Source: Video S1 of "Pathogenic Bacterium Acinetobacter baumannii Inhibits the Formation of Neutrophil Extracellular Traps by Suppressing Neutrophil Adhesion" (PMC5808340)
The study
The authors culture neutrophils isolated from the blood of healthy volunteers with or without A. baumannii, stimulate them with the chemical activator PMA (phorbol 12-myristate 13-acetate), and examine neutrophil extracellular traps (NETs, DNA released from neutrophils), survival and adhesion.

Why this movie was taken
It is the condition with 200 nM PMA and no bacteria, for comparison with a matching movie with bacteria. Neutrophils are labelled with PKH26 (red, a membrane dye). SYTOX green (green), a DNA dye that does not cross intact membranes, is in the medium to show extracellular DNA; it can also stain DNA inside cells whose membrane has become permeable. Single panel, confocal microscopy, glass-bottom dish, 37°C, 5% CO2, RPMI 1640 with 2% human serum. Stated timing is one image per minute over 0–5 h; the file has 268 frames, so the exact time per frame is unsure. No clock or scale bar is visible in the frames checked.

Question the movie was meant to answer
During PMA stimulation without bacteria, do the red and green signals change, and if so when, where and in how many cells?

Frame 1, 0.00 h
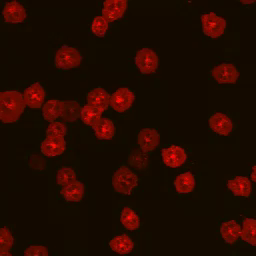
Human neutrophils are short-lived phagocytes that carry a lobed nucleus of compact chromatin and a cytoplasm packed with granules. PMA bypasses surface receptors and activates protein kinase C directly. In other work this drives the NADPH oxidase and adhesion; over roughly two to four hours, oxidants and granule enzymes such as elastase and myeloperoxidase help loosen the chromatin, the nuclear envelope breaks down, and the plasma membrane ruptures to release DNA as NETs. SYTOX tests that last barrier: it lights up only when it reaches DNA, whether through a leaky membrane or outside the cell, so its shape matters as much as its onset. Without bacteria, this movie shows what PMA alone does.

At the start, the roughly 30 neutrophils in view appear intact, since none shows clear SYTOX signal and no extracellular DNA is visible. PKH26 marks whole cell bodies and is brightest in a central patch, probably internal membranes that have taken up dye, while the darker pockets around it are probably nuclear lobes. Most cells are compact and rounded, singly or in small clusters, but several have angular or ruffled edges, suggesting attachment and early spreading. A few faint cells may carry less dye or lie out of focus, so dimness alone does not indicate death.

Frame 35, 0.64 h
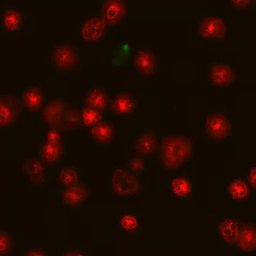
PMA-activated neutrophils are rearranging their shape and membranes, but nearly all still exclude SYTOX, so their plasma membranes remain effectively closed. Over the first 20 minutes or so, the angular edges give way to soft, dim margins around a brighter PKH26 centre. This fits thinning edges and dye collecting in internal membranes, perhaps through endocytosis and PKC-driven granule traffic, though a focus shift could add to the blur. The response is uneven: a cell right of centre steadily broadens, its paler neighbour changes outline repeatedly and ends with a large dark interior, and others stay compact. Rounded dark pockets outlined by PKH26 sharpen in several cells; they could be vacuoles or nuclear lobes. One cell near the lower edge moves out of view.

The first SYTOX signal appears only at the end, as a bright spot with a faint haze where no PKH26-labelled cell had been. It is therefore probably a drifting dead cell or DNA fragment, not a resident neutrophil caught releasing a NET.

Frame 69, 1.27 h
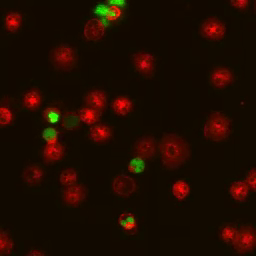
The first resident neutrophils are losing their membrane barrier: from about 0.96 h SYTOX enters about six of roughly 30 cells, starting in a pale cell left of centre. The routes look different. That cell keeps a bright, compact mass, so its membrane leaked while its chromatin was still condensed. A small central cell shows separate lobes that within minutes become a rounded mass filling most of the cell, with PKH26 pushed aside, as expected if chromatin decondenses and the nucleus swells. The bottom cell still shows distinct lobes. A cell just below the first fills smoothly, probably with already-loosened DNA, while a second pale cell has only just begun to admit dye, so its chromatin state cannot be read yet.

Only the top cell suggests NET release: SYTOX lies inside its PKH26 ring at 1.16 h, and one frame later, at 1.18 h, lobes of it lie outside, though a neighbour outside the field could contribute. Two SYTOX-negative cells are now thin PKH26 rings around dark interiors, perhaps swollen nuclei behind intact membranes. Most neutrophils still exclude SYTOX. The earlier drifting signal vanished quickly, supporting debris.

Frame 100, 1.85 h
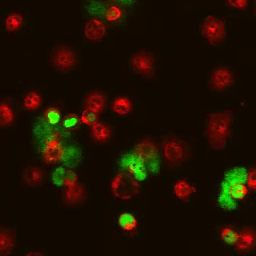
PMA-driven NET release is now clear: at least five resident neutrophils, counting the top cell, have DNA outside their PKH26-labelled bodies, and SYTOX has entered four more cells. Leakage usually comes well before release. The smoothly filled cell left of centre kept its DNA for about 0.3 h, then spilled it within one frame step at 1.31 h; a second cloud appeared beside the adjoining PKH26 ring at 1.35 h. The central cell held a rounded mass for about 0.6 h, then spilled it as abruptly at 1.69 h. A cell at the right edge went from spots to a filled interior to a broad cloud in about 0.3 h. Slow loosening thus ends in sudden escape, probably as swelling chromatin breaks through a weakened membrane and cortex. The clouds left of centre and at the top stay near their cells but dim, fitting dilution, bleaching or serum DNase.

Not every leaky cell releases: the bottom cell keeps its swollen DNA inside, and two pale cells hold bright, compact masses, more like death without NETs. Most neutrophils still exclude SYTOX, including an enlarging hollow PKH26 ring.

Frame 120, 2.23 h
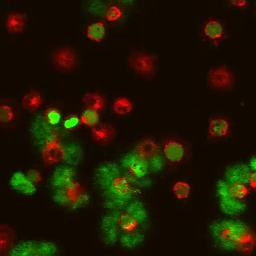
PMA-driven NET formation has moved from scattered cells to much of the population: roughly half or more of the neutrophils now admit SYTOX, and at least four more have released DNA. The bottom cell held its swollen DNA, then spills lobed clouds by 1.91 h, so it was only delayed.

The hollow PKH26 ring contracts without visible SYTOX until 2.04 h, then has DNA outside it by 2.06 h. This supports a swollen nucleus behind a closed membrane, and shows that a long leaky phase is not required: barrier failure and expulsion can come within minutes of each other.

Three broad cells on the right become PKH26 rings before they leak. One already has an inner ring at about 1.87 h, admits dye by 1.93 h and fills evenly. The other two retract their ruffled margins within a frame or two, at about 1.93 and 1.99 h; SYTOX follows within minutes, in lobes or on one side, and one is still patchy at 2.23 h. All three retain their DNA. Rounding may mean adhesion and cortex are failing, or that swelling chromatin pushes the cell round, as reported in PMA-treated human neutrophils (PMC6138659). The two compact, bright masses remain unchanged, still fitting non-NET death, while about a dozen neutrophils exclude SYTOX.

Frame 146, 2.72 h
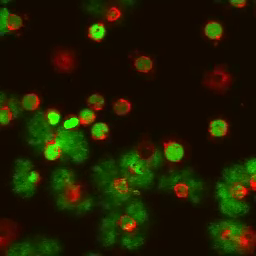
About half of the neutrophils that still excluded SYTOX now lose their membrane barrier, leaving roughly six without clear signal, including two broad, spread cells. Rounding again comes first: the upper central cell pulls in its margins around 2.40 h, is a PKH26 ring by 2.47 h, then slowly fills with dim SYTOX. A clustered cell rounds by 2.30 h, shows lobed DNA at 2.40 h, then fills. This supports contraction and chromatin loosening inside the cell, followed by gradual dye entry.

Release remains abrupt and unsynchronized. A faintly SYTOX-stained ring below and right of centre expels lobed DNA from 2.34 h, leaving a small PKH26-rich remnant, and the cell at the left edge follows from about 2.38 h. Left of centre, a cloud bursts out by 2.55 h, before the adjoining ring brightens at 2.64–2.72 h. Probably a local breach exposed DNA before dye reached what stayed inside, although an overlapping neighbour could be the source. Many swollen cells still retain DNA, so permeability alone does not cause expulsion. Older clouds keep dimming; the two compact masses persist.

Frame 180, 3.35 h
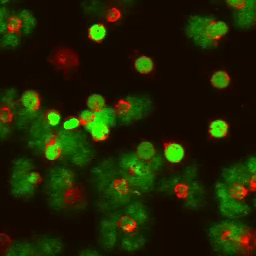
PMA-treated neutrophils are now mostly moving from leaky to ruptured: about five or six more expel DNA, each on its own schedule. The brightly filled cell beside the compact masses held its DNA throughout, then burst within one frame step at 3.31 h; its interior dims by about a quarter but stays filled, so only part escaped. The upper right cell began spilling to one side by 3.03 h. A lone cell just above centre is more telling: DNA appears outside from 3.01 h and is brighter than the dimming interior at 3.03 h, the interior brightens by 3.15 h, then largely empties. With no overlapping neighbour, this strengthens the idea that a local breach exposes DNA before dye fully reaches what remains within.

The broad, spread cell on the right retracts to a PKH26 ring by 2.83 h and fills with SYTOX over the next half hour without release, again placing rounding before leakage. Its upper left counterpart is still spread and excludes SYTOX, so PMA sensitivity varies. Several swollen cells keep their DNA, and the two compact masses persist.

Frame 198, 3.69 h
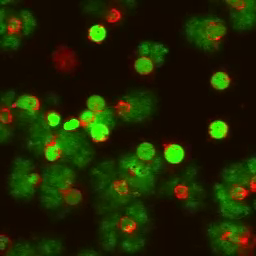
PMA-treated neutrophils that leaked earlier are still rupturing one at a time, while a few late cells lose their membrane barrier. The upper central cell, rounded since about 2.47 h, held swollen DNA for over an hour, then expelled a lobed cloud from one side at 3.65 h, within one frame step. Its interior stays filled, so a local breach probably let out only part of the chromatin at first. The upper right cell, spilling since about 3.03 h, gradually loses its bright bulge, so emptying can be slow even when the first escape is fast.

At lower left, a diffuse PKH26-labelled cell becomes a rounded body dimly filled by about 3.58 h, and the ring at the lower left edge also admits dye. Left of centre, a filled cell already trails a thin PKH26 thread toward the ring at the field edge; from about 3.5 h a PKH26 bead lies on that side and the cell tapers toward it. A remaining membrane tether or attachment is probably pulling on it.

The upper left spread cell still excludes SYTOX, and its ruffled outline keeps fluctuating without net retraction. The two compact masses persist.

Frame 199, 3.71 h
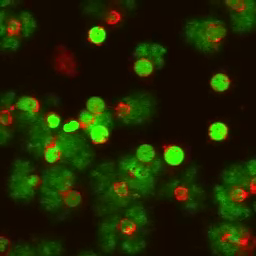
No neutrophil newly leaks or ruptures in this one-minute step, as expected when cells burst one at a time. The whole field shifts together by about a tenth of a cell width, so small changes in position are not cell movement. The spread cell at upper left still shows no DNA signal. Its outline goes from round to elongated, but it varied as much in the preceding minutes, so this fits a dim, ruffling margin rather than a commitment either to retract or to spread.

Left of centre, the filled cell still tapers toward its PKH26-marked bead, and a faint strand still joins them. The bead sits slightly nearer the neighbouring ring. This fits membrane sliding along a persisting tether, more than a tether that has snapped, although one frame cannot settle it.

The upper central cell's new cloud spreads slightly while its interior stays filled. The filled cell beside the compact masses, which released part of its DNA at 3.31 h, dims slightly inside while its bright neighbour does not; this may be more chromatin slipping out, but the change is small.

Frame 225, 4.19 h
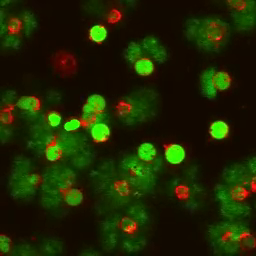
NET release has slowed to isolated events, and one of the filled, rounded cells on the right now ruptures. It keeps its DNA inside until 4.10 h; at 4.12 h a small patch lies outside, and by 4.19 h this is a broad cloud along one side while the interior dims. That fits swollen chromatin escaping through a local breach in a membrane that already admitted SYTOX. The cell beside the compact masses empties slowly instead: after its burst at 3.31 h its interior held, but from 3.71 h its SYTOX falls to about half by 4.19 h, leaving PKH26-rich remnants. Just above it, a filled cell grows a small, sharp-edged lobe from about 4.12 h, probably a bulge at a weak site. The upper central cell differs again: its cloud widens by 3.78 h, then barely grows while the interior stays full.

SYTOX brightens gradually in the dim lower left cells, as expected if permeability increases before release. The upper left cell still excludes it, but a dark pocket becomes clear inside by 4.12–4.19 h, possibly a swollen nucleus. A diffuse PKH26-labelled cell at lower right rounds by about 3.95 h, then appears dimly SYTOX-filled by 4.19 h, though nearby NET signal may contribute.

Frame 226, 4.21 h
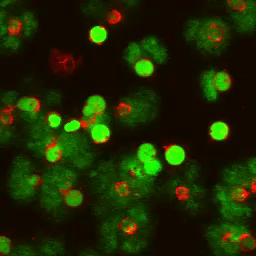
A swollen neutrophil below and right of centre expels part of its DNA within a single frame step, about a minute. At 4.19 h it was a SYTOX-filled sphere with a small notch in one side; now a compact lobe almost as wide as the cell bulges from that side, with no clear PKH26 rim, so it is more likely extruded chromatin than a membrane bleb. The lobe is brighter than the DNA inside, probably because SYTOX reaches it more freely, while the cell stays round and filled. This fits pressurized, loosened chromatin pushing through one local breach, with the rest still held back. The lobe's compactness beside older, diffuse clouds suggests that NETs leave dense and spread later.

The upper left cell still excludes SYTOX and remains partly spread, with angular, ruffled margins and fine internal PKH26 lines around its dark pocket. The video redraws dim detail more sharply at this step, so its apparent switch from round to angular is not good evidence of a shape change. The dark pocket remains, so a swollen nucleus behind a closed membrane is still possible there. Neighbouring filled cells hold their DNA.

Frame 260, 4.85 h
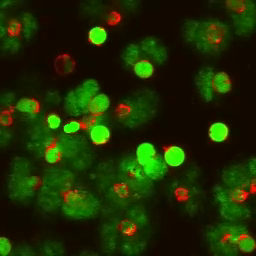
The last spread neutrophil, at upper left, now rounds and begins to leak, while cells already permeable keep rupturing one at a time. Its ruffled margins retract between 4.21 and 4.33 h, it is a PKH26 ring by about 4.40 h, and faint SYTOX appears in one half from about 4.66 h, on the side of the earlier dark pocket, which supports reading that pocket as the nucleus. PMA thus produces the same order here, only hours later: rounding, then barrier loss.

Two SYTOX-filled cells burst between 4.53 and 4.66 h. The cell left of centre carried a side lobe until 4.53 h; within one frame step the lobe is replaced by a larger, dimmer cloud, and the round body dims by about a third, then partly recovers. That shared drop favours a bulge at a weak site giving way over a separate overlapping cell. The dim lower left cell spills from about 4.55–4.57 h and pours out most of its DNA as a broad cloud beside a PKH26 remnant.

The DNA lobe expelled at 4.21 h spreads and blurs, supporting compact exit followed by expansion, while its parent brightens inside as SYTOX enters. The lower right cell also fills clearly, confirming leakage. Several bright spheres and both compact masses still retain their DNA.

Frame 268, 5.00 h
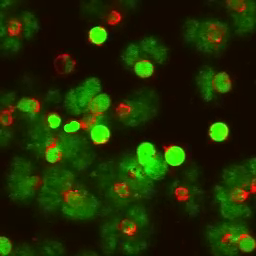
PMA-treated neutrophils end the movie in a late, slow phase: no cell newly ruptures in these nine minutes, and DNA already outside mostly just loosens. Left of centre, the recent cloud spreads slightly and dims while its round parent stays filled, fitting gradual expansion and dilution after a fast exit.

The last cell to leak, at upper left, confirms barrier loss. Its faint SYTOX becomes clearer but occupies only one side of the PKH26 ring, leaving the rest dark. Its DNA is therefore probably still confined to an off-centre nucleus or not fully loosened, unlike in the evenly filled spheres, though slow dye entry could contribute.

By about 5 h, essentially every resident neutrophil admits SYTOX and most have released DNA, often leaving small PKH26-rich remnants. Several bright spheres still hold theirs, and the two compact masses never expanded. PMA alone thus makes barrier loss nearly universal here, but release remains uneven in timing and extent.

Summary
PMA activates protein kinase C directly. In other work, oxidants and granule enzymes then loosen neutrophil chromatin, whose swelling rounds the cell and breaks the nuclear and plasma membranes (PMC6138659). At 0.00 h about 30 neutrophils are intact, with PKH26 throughout the cell bodies and no clear SYTOX. They first rearrange: edges soften by 0.64 h, and many later contract into PKH26 rings. SYTOX enters the first resident cells from about 0.96 h. Rounded, filled interiors suggest swollen, loosened chromatin. DNA escapes possibly at 1.18 h and clearly from 1.31 h, often starting within one frame step, through what look like local breaches, and often well after the membrane became leaky.

Roughly half the cells admit SYTOX by 2.23 h and about four in five by 2.72 h; rupture continues one cell at a time until about 4.66 h. The last spread cell rounds by about 4.40 h and leaks from about 4.66 h. By 5.00 h most cells have released DNA, leaving spreading, dimming clouds around PKH26-rich remnants. Several filled spheres and two compact masses have not.

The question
Yes, both signals change. SYTOX goes from no clear signal (0.00 h) to about six of 30 cells (1.27 h), about half (2.23 h) and essentially all (5.00 h). It appears inside cells first in most cases, then as extracellular clouds, clear in at least five cells by 1.85 h and around most by 5.00 h. PKH26 shifts from whole cell bodies to rings and small remnants, a redistribution rather than a proven loss of dye.

The movie answers this clearly for order, location and spread, but only partly for exact numbers and times: cells overlap, some cross the field edge, and frame timing is unsure. It shows no unstimulated cells, so alone it cannot prove PMA is the cause. The companion movie with bacteria but no PMA shows only sparse SYTOX (about 2% of the field late on, against nearly 40% here), which argues against imaging alone, but it is not a resting control.

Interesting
1. Release can be partial. The upper central cell expels lobes of DNA at 3.65 h yet stays filled at 5.00 h; other filled spheres hold everything from 3.35 to 5.00 h. Residual cortex or a narrow breach may restrain chromatin. I am confident of the retention, less of its cause. Test: image live actin, lamin and membrane in three dimensions, and disrupt actin after leakage.

2. Two adjacent cells left of centre keep compact, bright DNA from 1.85 to 5.00 h, probably death without chromatin loosening. Moderately sure; saturated signal may hide detail. Test: stain for citrullinated histone, elastase and caspase activity, and track NADPH oxidase activity per cell.

3. Rounding precedes leakage in several spread cells, including the upper left one, which stays spread for over four hours. Adhesion or cytoskeletal state may set the timing, swelling chromatin may itself force the rounding, or late rounding may simply mark slow PMA responders. Sure of the order, unsure of causation. Test: vary substrate adhesion or block integrins, image chromatin with a permeant dye, and measure oxidant production alongside SYTOX entry.

